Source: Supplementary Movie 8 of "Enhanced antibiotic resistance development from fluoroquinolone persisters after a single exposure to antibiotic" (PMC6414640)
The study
The authors treat stationary-phase E. coli with the fluoroquinolone ofloxacin for 5 h, remove the drug, and follow the cells during recovery. They ask whether surviving cells (persisters) suffer DNA damage and what part the SOS response plays.

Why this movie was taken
It is the no-drug control for the lexA3 mutant of strain MG1655. lexA3 encodes a LexA repressor that cannot be cleaved, which prevents SOS induction. The cells received no ofloxacin and carry a PrecA-gfp reporter plasmid, in which the recA promoter drives GFP (green) as a readout of SOS and DNA damage. Grey is phase contrast, where cells appear dark; green is GFP fluorescence, overlaid in one panel. Cells were placed on LB agar with kanamycin to retain the plasmid. Images were taken every 12 min; the file has 25 frames. No clock or scale bar is visible in the frames seen.

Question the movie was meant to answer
Without drug treatment, how do lexA3 cells behave over time in growth, cell length, division and reporter fluorescence?

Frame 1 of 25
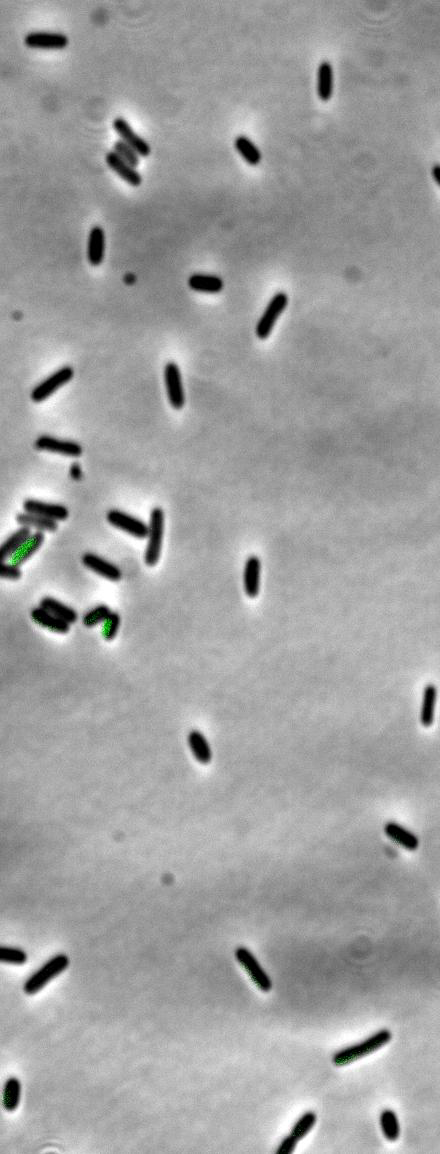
These are stationary-phase E. coli newly placed on LB agar, so nutrients are available again but growth has yet to show. Most are short, separate rods, as expected of cells that stopped growing after their last divisions; a few are longer, and one pair is still joined at a constriction, probably a division left unfinished or just completing. Their dense cytoplasm makes them dark in phase, while a few paler cells within clusters may have lost contents or lie out of focus.

In wild-type E. coli, RecA filaments on single-stranded DNA trigger LexA to cleave itself, releasing repair genes, recA itself and the division inhibitor SulA. The lexA3 repressor cannot be cut, so it should hold these genes down even if DNA is damaged. The movie tests whether undrugged cells can resume growth and division normally under that constraint.

PrecA-gfp is undetectable in most cells at this display setting, consistent with a repressed promoter. A few cells do fluoresce, two of them clearly. With LexA uncleavable, this cannot be read simply as SOS; basal promoter leakage, plasmid copy number, stable GFP made earlier, or autofluorescence of a compromised cell are likelier. Whether these cells grow will help separate those options.

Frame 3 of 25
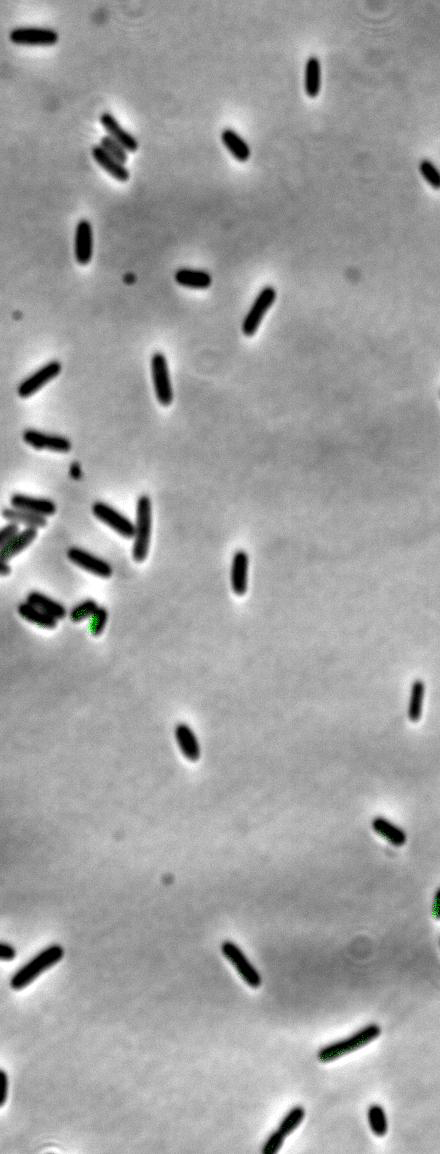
Many of the rods are leaving lag and starting to elongate: over 24 min they have lengthened modestly, by about a tenth to a fifth, and none has clearly divided. Nutrients probably let them rebuild ribosomes and restart wall synthesis along the side walls before the division machinery catches up. The resumption is uneven. Some cells, including the thin rod near the edge, hardly change, and the pale cells in the clusters do not visibly grow. The constricted pair is still joined, and one rod now shows a small bulge on its flank, possibly a local wall defect.

The bright pale cell in the left cluster loses about four-fifths of its peak GFP in two steps with little growth, so dilution cannot explain it. Bleaching alone is unlikely because the nearby bent fluorescent cell keeps most of its signal. Leakage through a damaged envelope would fit the loss and the pale cytoplasm, but proteolysis could also remove GFP from a living cell; only later growth can tell these apart. The fluorescent cell at the far edge came into view as the field drifted, so it is not new induction. No growing cell clearly switches on PrecA-gfp.

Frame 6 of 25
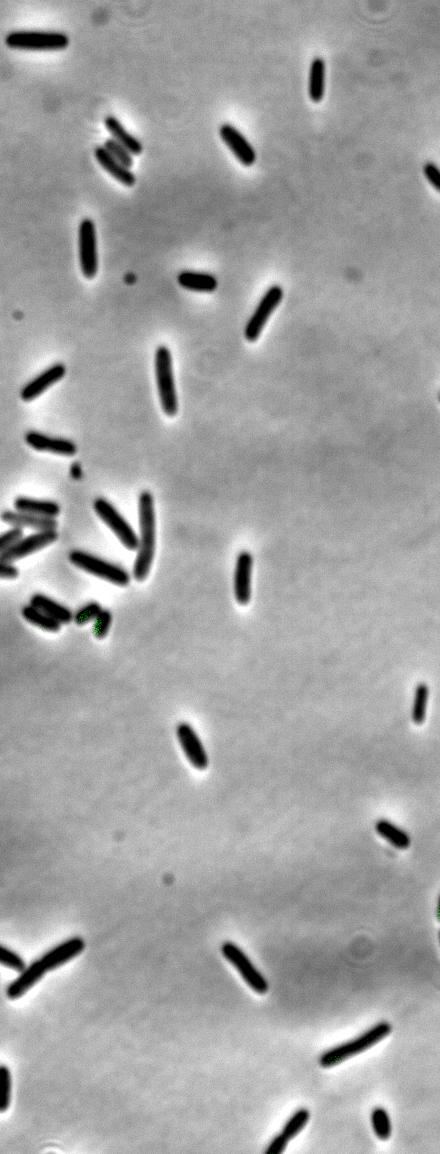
The growing cells are now adding length faster than they did at first. The fastest rods gain roughly a third to a half in 36 minutes, with little change in width. This fits MreB-guided wall synthesis along the sides. No cell has separated, but the long rod at the lower-left edge now shows a shallow waist, probably FtsZ-driven constriction beginning. Other cells barely lengthen, including the thin rod, so exit from lag remains uneven. The flank bulge has not enlarged, which argues against progressive wall failure.

The pale cell that lost its GFP now extends past its neighbours, so it is probably alive and a leaking envelope becomes less likely, though sliding is possible because its far end is hidden. Its paleness may partly reflect less dense cytoplasm.

PrecA-gfp is fading in the bent fluorescent cell, which is not growing, so bleaching, leakage or turnover is more likely than dilution. The long fluorescent rod also dims as it elongates, where dilution could contribute. No growing cell visibly induces the reporter.

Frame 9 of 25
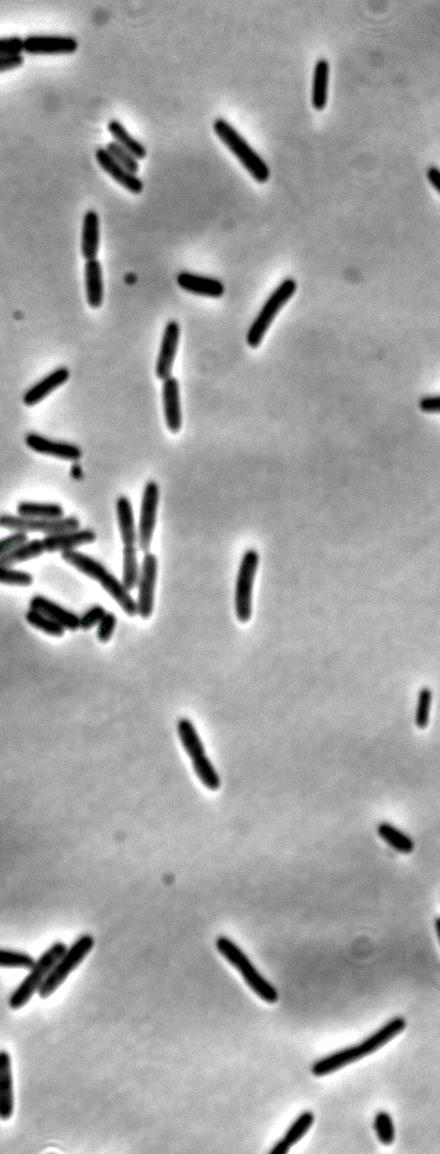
The fastest cells have now gone from elongation to division. The lower-left rod with the shallow waist splits first, and its daughters come to lie side by side. The tall rod in the central cluster and two isolated rods above it then pinch near midcell into daughters of similar length, while other rods are only beginning to constrict. FtsZ rings are presumably directing septal wall synthesis after chromosomes separate, so uncleavable LexA does not prevent these first divisions. Short rods, including the thin one, barely lengthen, so lag times still differ widely.

Growing cells also become paler in phase, probably as their dense stationary-phase cytoplasm dilutes. The pale clustered cells extend too. The one that lost its GFP now shows constriction-like waists, so it is growing and preparing to divide, which argues strongly against a ruptured envelope.

PrecA-gfp shows no clear induction through division. The bent cell fades further without evident growth, and the long rod elongates without dividing as its residual signal disappears, consistent with inherited GFP being diluted or bleached. A weak signal appears at the field's edge in another clustered cell, most of which is still out of view.

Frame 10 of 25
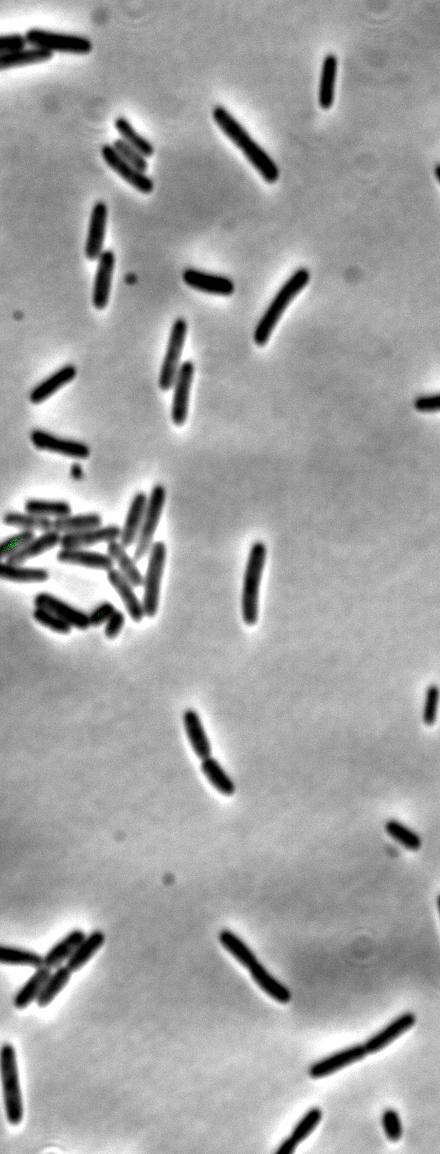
Division is now spreading through the fast-growing cells. In the central cluster, the diagonal rod, the upright rod beside it and the waisted rod on the left each split near midcell within 12 minutes. A pale cell with waists also appears to separate, which strengthens the case that pale cells are viable. The two side-by-side rods at lower left each pinch again, making four. A second round so soon suggests their long mother already held several chromosome copies, as overlapping replication in rich medium would allow.

Elsewhere, the long lower-right rod constricts deeply at midcell, and two isolated sister pairs begin sliding past each other, probably as elongation pushes on poles held by the agar. Several short, dark rods still barely lengthen.

PrecA-gfp is weak but clear in one cell at the cluster's edge, about as strong as the bent cell was after an hour, while the bent cell itself keeps only a trace. This edge cell is just moving into view with drift and growth, so its appearance is not good evidence of induction, though slow accumulation cannot be excluded. The dividing cells fully in view stay dark, consistent with continued LexA repression.

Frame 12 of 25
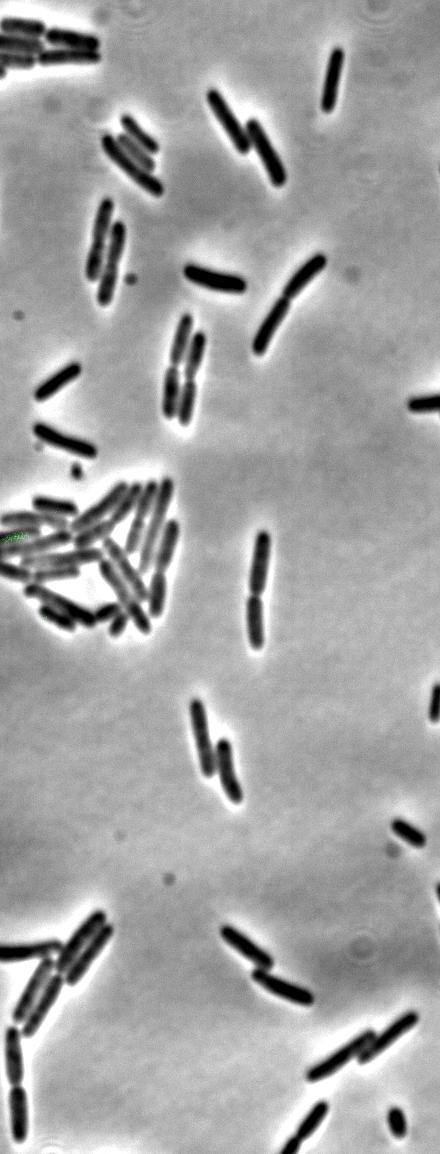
The early starters have moved into repeated cell cycles while later cells make their first division. Both sisters of one isolated pair grow by roughly half in 24 minutes, then pinch together near midcell to make four. Such close timing suggests that sisters inherit similar size and replication state. The long upper rod splits first, followed by the upright rod beside the main cluster, and the bowed diagonal rod is now constricting. None is filamenting, so repression of SOS genes is not blocking routine chromosome segregation or septation.

Daughters often slide alongside each other after separating, and cells in the main cluster realign into parallel packs, probably because elongating cells push while adhesion and agar confine them. The once-fluorescent bent cell comes apart at its bend into two short rods as a growing neighbour presses in, so it was probably a joined sister pair. The smallest dark rods still barely lengthen.

The weak PrecA-gfp signal in the growing cell at the cluster's edge persists in every image and slightly weakens, so it is real but not rising. Basal expression or inherited GFP remains likelier than SOS induction.

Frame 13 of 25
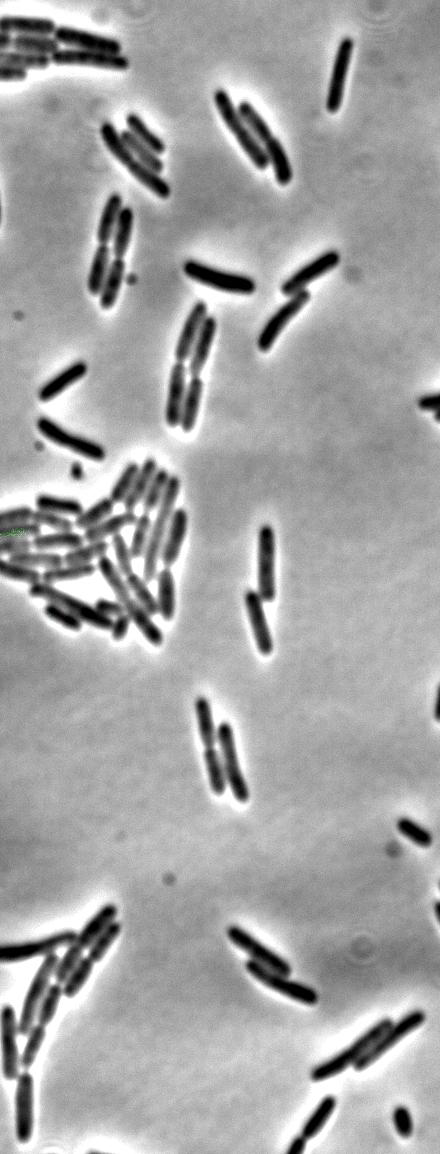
The early starters in the main cluster go through a burst of septation: within 12 minutes at least four rods split near midcell, including the upper diagonal ones, an inner diagonal rod and those at the left. Their daughters are about half the mother's length, as expected of routine FtsZ-driven division. One long, pale upright rod beside them stays undivided. It may simply be late, so it is not yet evidence of filamentation.

At lower left, both rods of one side-by-side pair divide, but only one clearly does in the neighbouring pair. An isolated pair below the cluster also has one sister pinched while the other is intact, so the sister synchrony I noted earlier is not general.

Newly separated daughters near the cluster and farther up kink at their shared pole and start to slide past each other, probably as elongation strains the remaining pole contact. The smallest dark cells barely change.

PrecA-gfp remains only faint specks at the cluster's edge, so this division burst brings no visible induction.

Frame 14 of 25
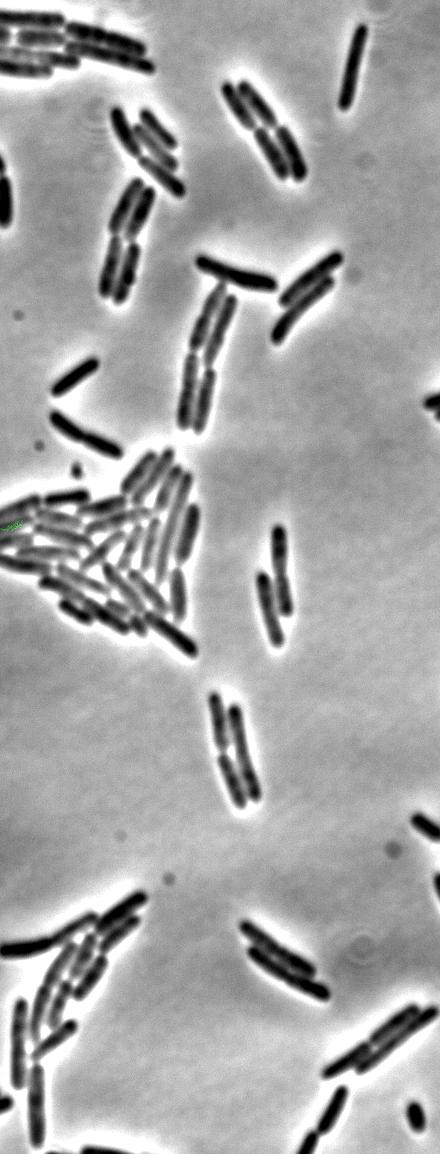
Division now reaches cells that lagged behind the early starters. In the topmost isolated pair, both sisters split near midcell within the same 12 minutes to make four side-by-side cells. Nearby, the long rod of a small group separates into two and kinks at the new poles, and one of the paired rods at lower right also divides. In the main cluster, the long diagonal rod on the outer edge splits too. A dark rod above the cluster and one cell of an isolated pair are pinching at midcell.

The curved dark rod and the solitary upper rod lengthen without dividing, as does the pale upright rod in the cluster. These cells are still within a plausible pre-division length, so delay fits better than a SulA-type block, which uncleaved LexA should prevent. The smallest dark cell still barely grows.

Recent daughters beside the curved rod have slid into parallel alignment. PrecA-gfp specks persist at the cluster's edge, slightly more visible as drift brings that cell into view, while dividing cells show none.

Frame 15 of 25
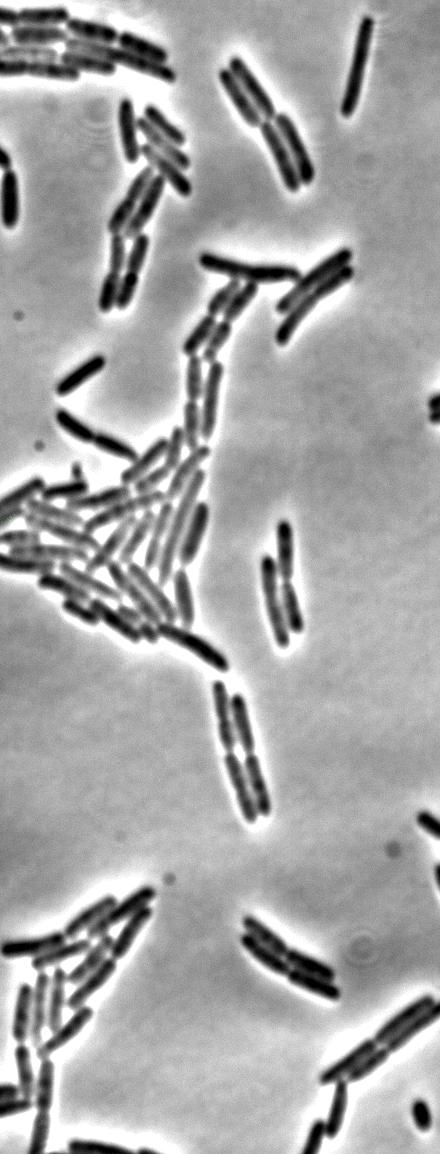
Descendants of the early starters are now growing into one another while still dividing. The column of four cells beneath the curved rod makes about three more divisions in 12 minutes: both upper cells and one lower cell split, while the last stays whole. Its lower end reaches the main cluster and its upper half bends, probably because elongating cells are now held at both ends and buckle.

Slower cells are dividing too. The intact sister below the cluster splits one interval after its partner, and both rods of the lower-right side-by-side pair divide. The pinched dark rod above the cluster separates more fully. The curved rod now has a waist near midcell, supporting delayed division over a block. The pale upright rod and solitary upper rod lengthen undivided, and the smallest dark cell barely changes.

The weakly fluorescent cell at the cluster's edge is pushed back toward the edge of view as its neighbours grow, and only a trace of PrecA-gfp remains in the part still visible. With most of the cell hidden, this drop cannot be read as true loss of GFP, but nothing suggests a building SOS response.

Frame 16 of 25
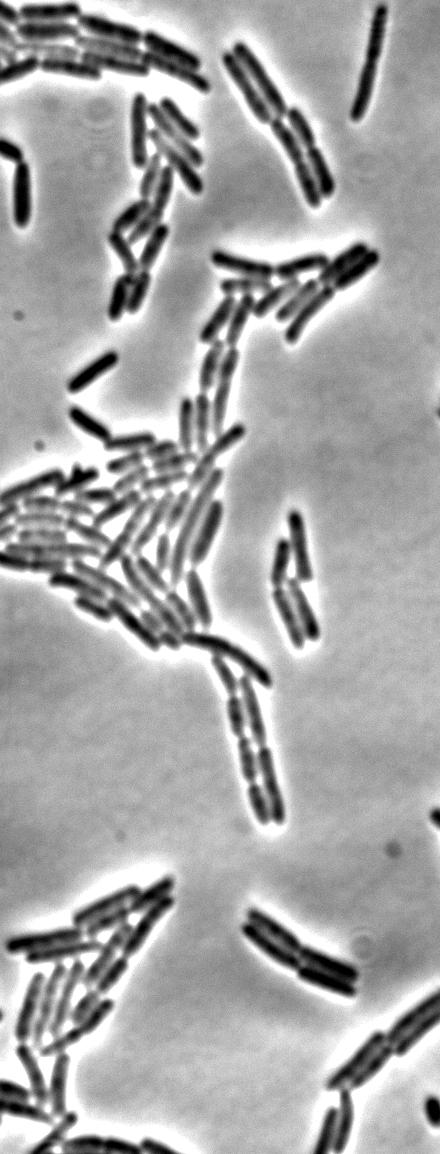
Delayed cells now complete the divisions they were preparing. The waisted curved rod splits into two normal-looking rods that kink at their new poles, which confirms delay over a block. Both parallel rods beside it also divide, and the intact sister in the isolated group right of the main cluster finally septates, making four. Within the cluster at least two pale rods split near midcell, so division continues under crowding. The pale upright rod is the exception, staying undivided with little added length this time. One cell like this among dividing neighbours is weak evidence for filamentation; slow growth is as plausible.

Growth also keeps deforming the microcolonies. Below the cluster, two cells in one file divide as the column's upper end meets the dark edge rod, which bends over it, probably pushed by cells extending toward each other. The solitary upper rod lengthens and the smallest dark cells barely change.

No PrecA-gfp is visible, so these divisions bring no detectable reporter induction.

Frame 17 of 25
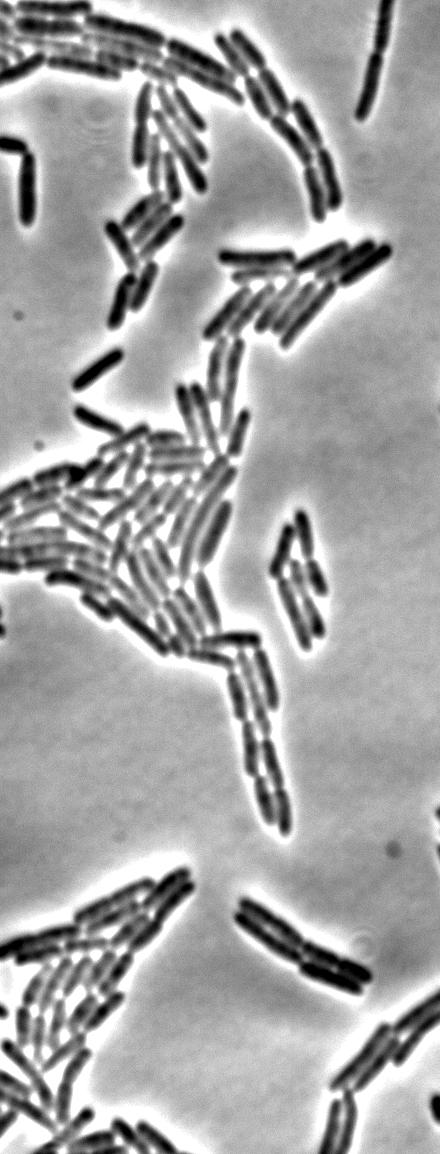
Several slower lineages reach division in this interval. The solitary upper rod, which had only been lengthening, splits near midcell and kinks there, so it too was delayed, not blocked. In the isolated group right of the main cluster, two of the four rods divide and their daughters wedge together, making six. Both upper rods of the tall side-by-side pair split as well.

Growth also turns cells at the points of contact. The bent dark rod below the cluster is replaced by two shorter rods at an angle, most likely daughters from a division near the bend, which the column's push then folded apart. Above the cluster, the waisted protruding rod separates and its outer daughter swings upright beside the neighbouring file. The arc at the top now meets the tall pair.

The pale upright rod again neither divides nor clearly lengthens. A filament would keep elongating, so slowed growth now seems likelier. The smallest dark cell stays nearly unchanged, and PrecA-gfp remains undetectable.

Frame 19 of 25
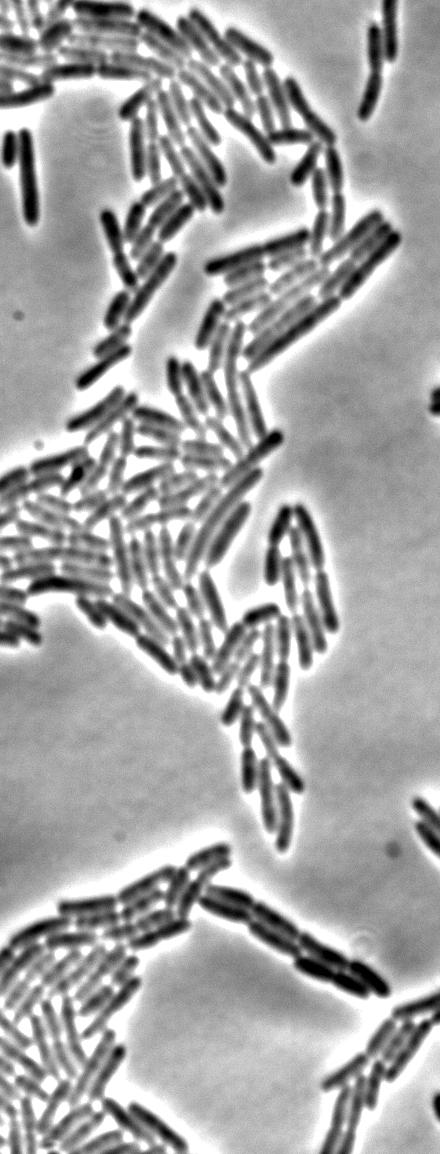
Exponential growth is now outrunning the free space, so files of cells yield under their own push. The arc's tip reaches the diagonal pack in the first 12 minutes. In the next 12, the file buckles and two rods swing out sideways, as expected when cells elongate between fixed ends. The column below the main cluster breaks into a zigzag although its tip is free; drag from the agar and slipping pole contacts probably suffice. The lower-left colony also runs into the dark rods and its tip deflects upward.

Division keeps pace. Those dark rods septate to form a longer double file, and the upper-left rod of the isolated group splits. At the left edge, two rods that met at a right angle now lie side by side.

The long pale rod and its dark neighbour at the cluster's edge lengthen by only a few percent, far behind their dividing neighbours, and the pale rod is no longer than some cells here are when they divide. That again favours slow growth over filamentation. Drift has carried the compact dark cell almost out of view; it had not grown while it was whole in the field, so it could be dormant or dead. PrecA-gfp remains undetectable, so crowding brings no visible induction.

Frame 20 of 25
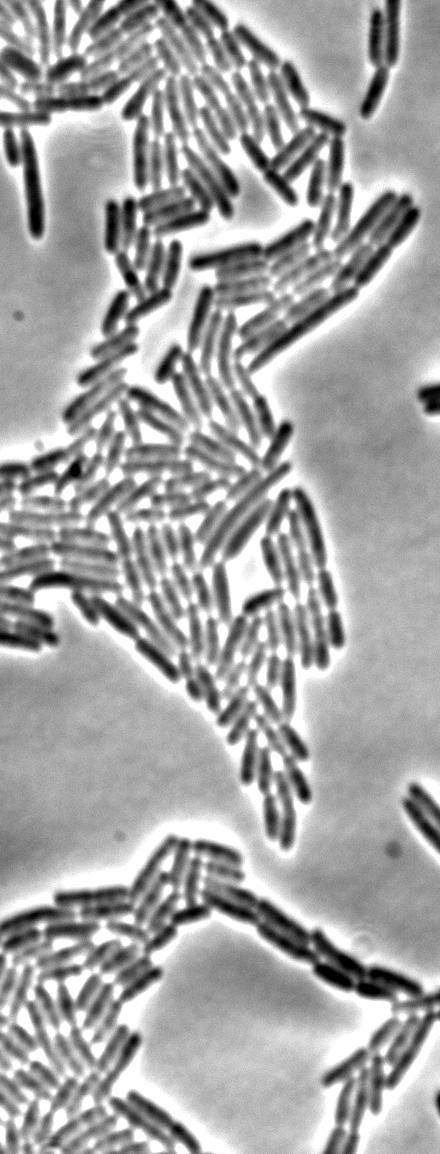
Neighbouring lineages are now fusing into a connected sheet as continued elongation and division close the gaps between them. The group right of the main cluster comes into contact with it, enclosing a small empty space, and the left-hand chain above links down to the same cluster. At lower left, the dark double file reaches the lower-right colony, and its end slides along that colony's edge.

Division continues inside the packed cluster: several parallel upright rods split near midcell into a second row. The rod protruding at the cluster's edge also divides, and its outer daughter pivots toward upright. The tip of the column below hardly advances while its cells pack more broadly, probably because drag makes sideways rearrangement easier than pushing forward.

The long pale rod and its dark neighbour remain undivided with little added length, while the narrow dark rod at upper left lengthens without septating, so division delay persists there. The compact dark cell has now drifted out of view. A much smaller dark body engulfed by the sheet shows no growth and may be a dead cell or debris. PrecA-gfp remains undetectable.

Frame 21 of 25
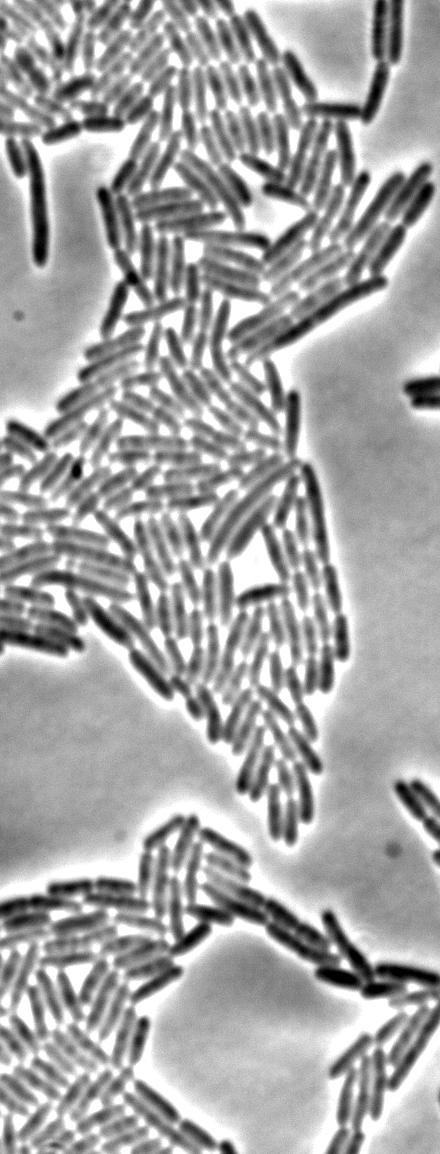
The colonies are now joining from several sides, and division in the packed interior is spent mostly on filling remaining gaps. The left-hand chain broadens against the main sheet and closes most of the open channel between them, while the rod protruding at upper right meets the neighbouring dark file and makes a new bridge. The tip of the lower column does not advance, which supports growth being taken up by sideways packing and filling.

The dark double file linking the two lower colonies is held at both ends, and one rod now swings out of line, probably because elongation compressed the file until a pole contact slipped. On the lower-left colony's bulge, the outermost diagonal rod splits and its daughters fold apart; a waisted rod along the nearby rim also separates.

The narrow dark rod at upper left lengthens without dividing. The long rod along the diagonal pack's outer rim, which has been elongating freely, shows a faint waist near its middle, so it is probably reaching septation instead of filamenting. PrecA-gfp remains undetectable, and no clear filament appears.

